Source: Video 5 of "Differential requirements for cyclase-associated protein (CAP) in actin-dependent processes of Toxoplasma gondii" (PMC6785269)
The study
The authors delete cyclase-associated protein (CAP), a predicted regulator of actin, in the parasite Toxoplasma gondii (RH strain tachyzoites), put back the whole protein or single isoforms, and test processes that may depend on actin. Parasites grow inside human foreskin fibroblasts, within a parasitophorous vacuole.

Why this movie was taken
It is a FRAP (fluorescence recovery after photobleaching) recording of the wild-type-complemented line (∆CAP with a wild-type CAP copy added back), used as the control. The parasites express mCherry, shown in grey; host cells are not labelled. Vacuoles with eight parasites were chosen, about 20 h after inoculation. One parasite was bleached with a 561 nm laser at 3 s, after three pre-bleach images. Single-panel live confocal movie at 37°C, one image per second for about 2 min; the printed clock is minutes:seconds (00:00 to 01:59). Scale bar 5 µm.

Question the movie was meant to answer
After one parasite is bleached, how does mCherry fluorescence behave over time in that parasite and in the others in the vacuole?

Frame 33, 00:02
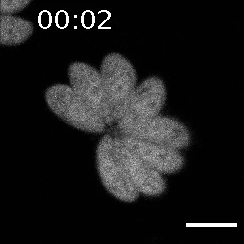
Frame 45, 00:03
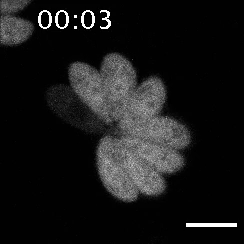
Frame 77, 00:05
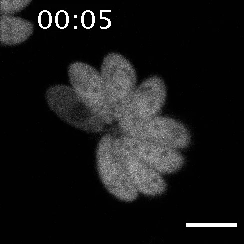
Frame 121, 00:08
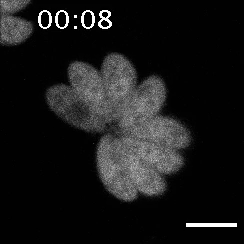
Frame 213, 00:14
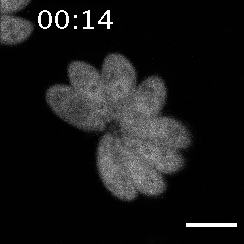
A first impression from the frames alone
The earliest strong donor meets the bleached parasite only at the basal end, suggesting an ordered bridge network. Seen: the parasite at the other open end of the arc falls to about 92% by 8 s, ahead of the adjacent sibling (about 94%) and the other five (about 96-98%), although all later converge. It shares no long side border with the bleached cell. Inference: a single shared basal chamber with equal necks would make all seven siblings dim together, whereas staggered loss suggests branched links or necks of unequal width. The two arc ends could be recent sisters whose connection closes the ring of the rosette, but lineage is not visible. Differences are only a few percent, measured in one focal plane.

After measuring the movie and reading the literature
One parasite in a rosette dims sooner
After one of eight connected Toxoplasma parasites was bleached, the one across the gap lost red protein a few seconds before the other six, which could mean easier access to their shared centre or hidden bleaching of that neighbour; one recording cannot tell.

The tests that would settle this, bleaching each parasite in turn and imaging in depth, cannot be run on this file, and the one substitute I ran went against the stronger reading. What remains is one early donor among seven siblings, in one vacuole and one bleach.

Toxoplasma parasites in a rosette share cytosol through a central residual body. Here the bleached parasite refills from 23% to 83% of its starting signal by 20-30 s. The parasite at the other open end of the arc falls to 93% by 8 s, when the other six are at 94-97%. Its step relative to the others is 2.1%, beyond all 80 late windows even after picking the worst of seven cells, though only about eight windows are independent. It is the steepest cell in 300 of 300 jittered ROI sets. It is weaker if the first post-bleach image is left out: 2.5% of late windows then match it. The adjacent sibling's early loss is mostly bleach spill, already present in that image.

The cause is untested. A chain of parasites along the arc fits badly. A hub fits, and over the full trace fits better if the early donor has a wider neck. But when the fit starts at 4 or 6 s, with starting levels left free, that advantage disappears or reverses, and another cell, which also drifts late, gains most. All the evidence for easy access therefore sits in the first seconds. Fast exchange would look like this; so would hidden bleaching of an out-of-plane part of the donor, which then mixes through the cell. Its in-plane signal was intact at 3 s, which speaks against spill but does not exclude it. Mass balance does not decide. No bridge order, branch or sister relation is shown.

There is no clean repeat in two other movies. Without CAP one partner does nearly everything; in the ∆Gra2 rosette the fastest cell is next to the bleach and spill confounded.

The source paper plots these very curves in Fig 5Bi, with the stagger lost in overlapping lines, and says all parasites appear to contribute in most cases. The nearest other paper sorts vacuoles into distributed, single-partner or no recovery. Unequal connectivity is thus known in coarse form. What would be new is graded donor speed inside one fully connected rosette. That is a 2% effect seen once, and I give it about one chance in four.

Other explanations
(1) Bleach spill into an out-of-plane part of cell 8, mixing into the plane in 1-3 s: about 35%. For: spill into cell 2 is seen; the whole effect is early, and late-start fits do not need a wide neck. Against: no in-plane loss in cell 8 at 3 s (basal quarter 1.012), no shared side border, cell lies lengthwise in the plane. Mass balance does not decide: the sum over eight cells is 7.16 at 3 s and 7.18-7.24 afterwards, and visible sibling loss (0.26) is below B's gain (0.33).
(2) Branched links, cell 8 as branch point or joined directly to B: about 15%. All cells through 8: chi2 345, BIC 386 against 379 for the free hub; hub plus direct B-8 381, but hub plus B-6 does better, 376.6.
(3) Noise, focus wander: about 10%. Late differences reach 2-4% but are slow; see the weaker no-3 s-frame result.
(4) Strict chain along the arc: rejected.
(5) B and 8 as recent sisters: untested; lineage is not visible.

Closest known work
Nearest: PMC6147133 (ASH4; opened, passages). FRAP sorted into distributed, single or no recovery, about 10% single recovery even in wild type; mutant pairs linked by their own residual body. Same: unequal connectivity between vacuole mates. Different: all-or-none classes, no donor timing in the passages read.
PMC6785269 (source, opened, passages): same curves plotted; single-partner transfer between basally close cells in ∆CAP.
PMC5477499 (opened, passages): FRAP, serial TEM of an eight-cell rosette on one residual body, openings 322 ± 53 nm (n=111), early bradyzoites linked two by two.
PMC5375643, PMC6372287 (opened, passages): actin and formin dependence; no donor order seen.
Left as new: only a possible graded donor speed within one fully connected rosette, n = 1.

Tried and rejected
Equal chain, equal ring and free arc chain. Direct B links to 2, 3, 4, 5 or 7 add nothing (chi2 395-396); B-6 (376.6) beats B-8 (381.4), so a unique B-8 bridge is not supported. ROI choice, registration and sudden focus jump as causes. My own stronger claim of a wide neck on cell 8 is narrowed: it does not survive late-start fits. Generality in ∆Gra2: freeing one neck improves chi2 from 292 to 274 for adjacent a (spill) and 280 for c, with g at 282. Positive control: in ∆CAP one partner falls to .68 while B rises to .66 and the other six stay at .95-.98.

